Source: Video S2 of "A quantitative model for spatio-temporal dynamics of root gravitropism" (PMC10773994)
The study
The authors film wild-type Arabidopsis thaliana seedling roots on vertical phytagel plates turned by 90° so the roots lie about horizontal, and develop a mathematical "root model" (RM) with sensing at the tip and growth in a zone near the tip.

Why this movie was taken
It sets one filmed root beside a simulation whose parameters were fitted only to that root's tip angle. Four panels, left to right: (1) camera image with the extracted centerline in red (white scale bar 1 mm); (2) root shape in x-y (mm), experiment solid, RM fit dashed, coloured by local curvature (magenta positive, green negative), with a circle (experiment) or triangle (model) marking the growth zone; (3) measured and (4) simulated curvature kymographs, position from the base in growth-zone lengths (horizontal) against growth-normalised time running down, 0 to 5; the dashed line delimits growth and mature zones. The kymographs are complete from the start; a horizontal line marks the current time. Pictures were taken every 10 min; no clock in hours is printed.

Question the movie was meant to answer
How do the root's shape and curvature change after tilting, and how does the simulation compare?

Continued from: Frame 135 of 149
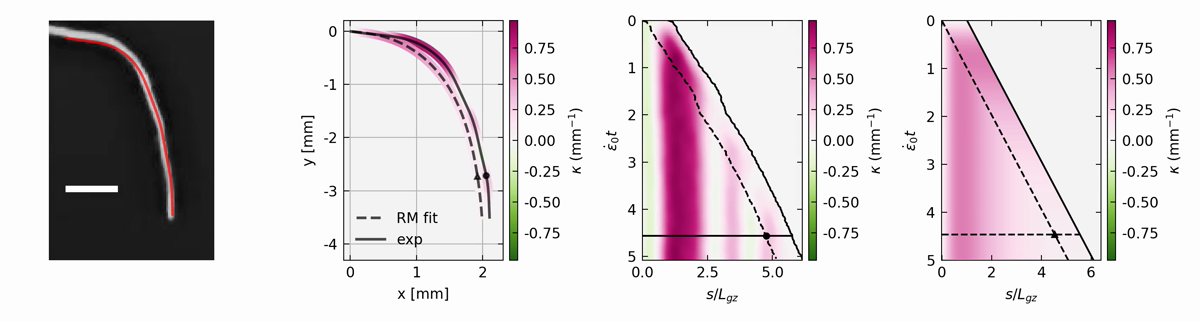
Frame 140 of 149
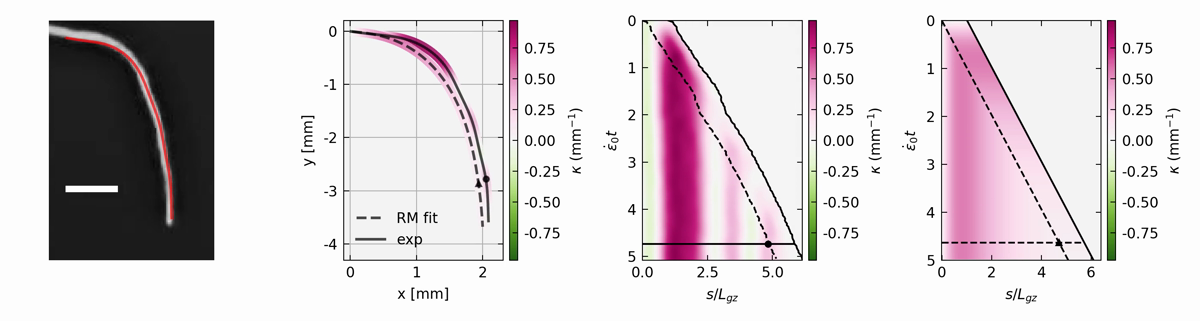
The root is growing nearly straight down, still elongating but now slightly more slowly than the model, and it makes no new turn. The tip advances roughly 0.1 mm in 50 min (at 10 min per picture), about two-thirds of its pace in the middle of the movie. The simulation gains a little more at its constant rate and now reaches slightly deeper than the root. Growth has declined gradually, from about 0.19 mm/h after the early slowdown to about 0.13 mm/h now. Its cause is not visible; a smaller supply of new cells or less expansion per cell are both possible.

The growth-zone boundary has reached about the middle of the third bend, whose curvature neither deepens nor relaxes measurably. The tissue ahead is almost straight, so its flanks are elongating nearly equally. The growing part is within a few degrees of vertical, so gravity sensing probably sustains very little auxin asymmetry, and slower growth would also slow any new bending.

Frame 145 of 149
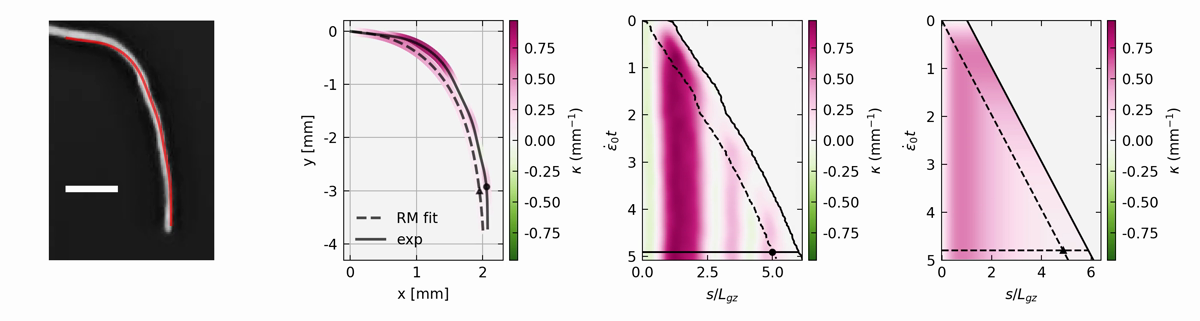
The root keeps extending almost straight down, its two flanks elongating nearly equally, and it starts no new bend. The tip and the growth-zone boundary each advance roughly 0.12 mm in 50 min (at 10 min per picture), about as much as the constant-rate simulation, so the recent slow pace has not fallen further. A mild, gradual decline still fits the slightly flattening course of tip position over the later half of the record.

The boundary has crossed more of the third bend and now lies beyond its middle. The cells left behind hold their curvature, and the two older bends are unchanged, so mature tissue still shows no measurable unbending. Ahead of the boundary, the young tissue is close to straight and within a degree or two of vertical. With so little tilt left, columella sensing probably sustains almost no auxin difference between the flanks. Root and simulation now agree in direction and nearly in depth, but not in where curvature is stored.

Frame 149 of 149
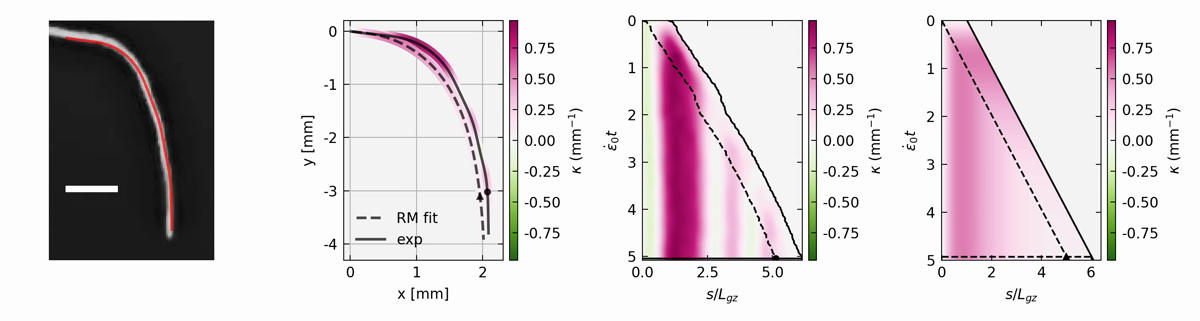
The root ends the record growing almost straight down, with nearly equal elongation on its two flanks and no new bend. The tip adds roughly 0.1 mm in 40 min (at 10 min per picture), close to its recent pace, and the growth-zone boundary moves toward the distal edge of the third bend. Most of that bend now lies in tissue that has stopped elongating, and all three bends keep their places and strength.

Over about a day, tip reorientation, strongest early, was written into the organ as cells carried their curvature out of the growth zone. This fits tip sensing driving unequal growth in a short zone, probably through auxin, with little stimulus left near vertical.

The simulation reproduces that approach, the near-vertical direction and almost the depth. It stores a weaker, broader bend closer to the base and lacks the later pulses, so tip angle alone does not fix the curvature pattern. Whether nutation, gel contact or pulsed sensing caused those corrections remains open.

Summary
The root senses tilt in its cap and bends by unequal elongation of its flanks in the growth zone. From other work, settling amyloplasts redirect auxin to the lower flank and slow its growth [PMC7601833]; this movie shows only the resulting shape. Times assume 10 min per frame. The root started about 10° below horizontal and straight. It turned at 9–12° per hour at first, so that by 3.5 h (frame 22) its tip was at about 46° below horizontal and by 6.7 h (frame 41) near 70°. Turning then stalled near 72° until about 11 h (frame 66). Elongation fell from about 0.2 to 0.1 mm/h early in this stall (about 7–9 h, frames 44–56), recovered to 0.19 mm/h before turning resumed, and later declined gradually to 0.13 mm/h. A second correction brought the tip to about 81° between 11 and 15 h (frames 66–90). After a pause near 80°, with perhaps a slight back-turn, a third one from about 17 h (frame 104) brought it within 1–2° of vertical by about 23 h (frame 140). By 24.7 h the root had added roughly 4 mm of length and its tip lay about 3.8 mm deep. Cells leaving the growth zone kept their curvature, so the mature root records the earlier turns, with no visible unbending.

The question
The movie answers clearly for this one root, but only partly for the mechanism. Curvature builds behind the tip, stays in place as cells mature, and is followed by straighter tissue as the tip nears vertical (frames 22, 41, 60, 149). The simulation reproduces the approach to vertical, the fixation and nearly the final depth. It misses the tight main bend, storing broader curvature of a little over half the peak strength closer to the base (frames 22, 60), and both later bends (frames 81, 103, 124, 149). Its constant growth rate also misses the root's changes of pace (frames 41–71). Sensing and auxin are not visible, so agreement in tip angle cannot prove the assumed mechanism. The study's other simulation shows a model root overshooting vertical when its curvature sensing (proprioception) is switched off. This root shows no clear overshoot, which fits such straightening without demonstrating it.

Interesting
1. The root corrected in pulses: the second and third turned the tip by about 9° each and began roughly 6 h apart, with flat or faintly reversed tissue between them. Delayed feedback, nutation or gel contact could cause this. I am confident of both bends, less so of the slight back-turn between them, and unsure of any rhythm. Many roots, including untilted and starchless *pgm* roots, could be filmed with an auxin reporter.

2. Turning stalled almost 20° short of vertical for about 4 h, even after growth recovered, yet the root later turned some four times faster with less than 10° of tilt left. A fixed tilt threshold therefore cannot explain the stall by itself. Sensitivity to tilt may have changed, straightening may have balanced the response while curved tissue was still growing, or nutation may have opposed it. The stall is clear, its cause is not. Roots could be tilted by 10–30° while auxin asymmetry is imaged, and actin–myosin XI mutants, whose straightening is impaired in stems [PMC10352312], compared.

3. Growth slowed transiently as the main bend ended (about 7–9 h). Bending might carry a growth cost, or light, temperature or gel contact might have changed. I am fairly sure of the slowdown, which the camera image shows as well as the trace, but not of a link to bending. Untilted roots on the same plate, with cell-length and division measurements, would test this.

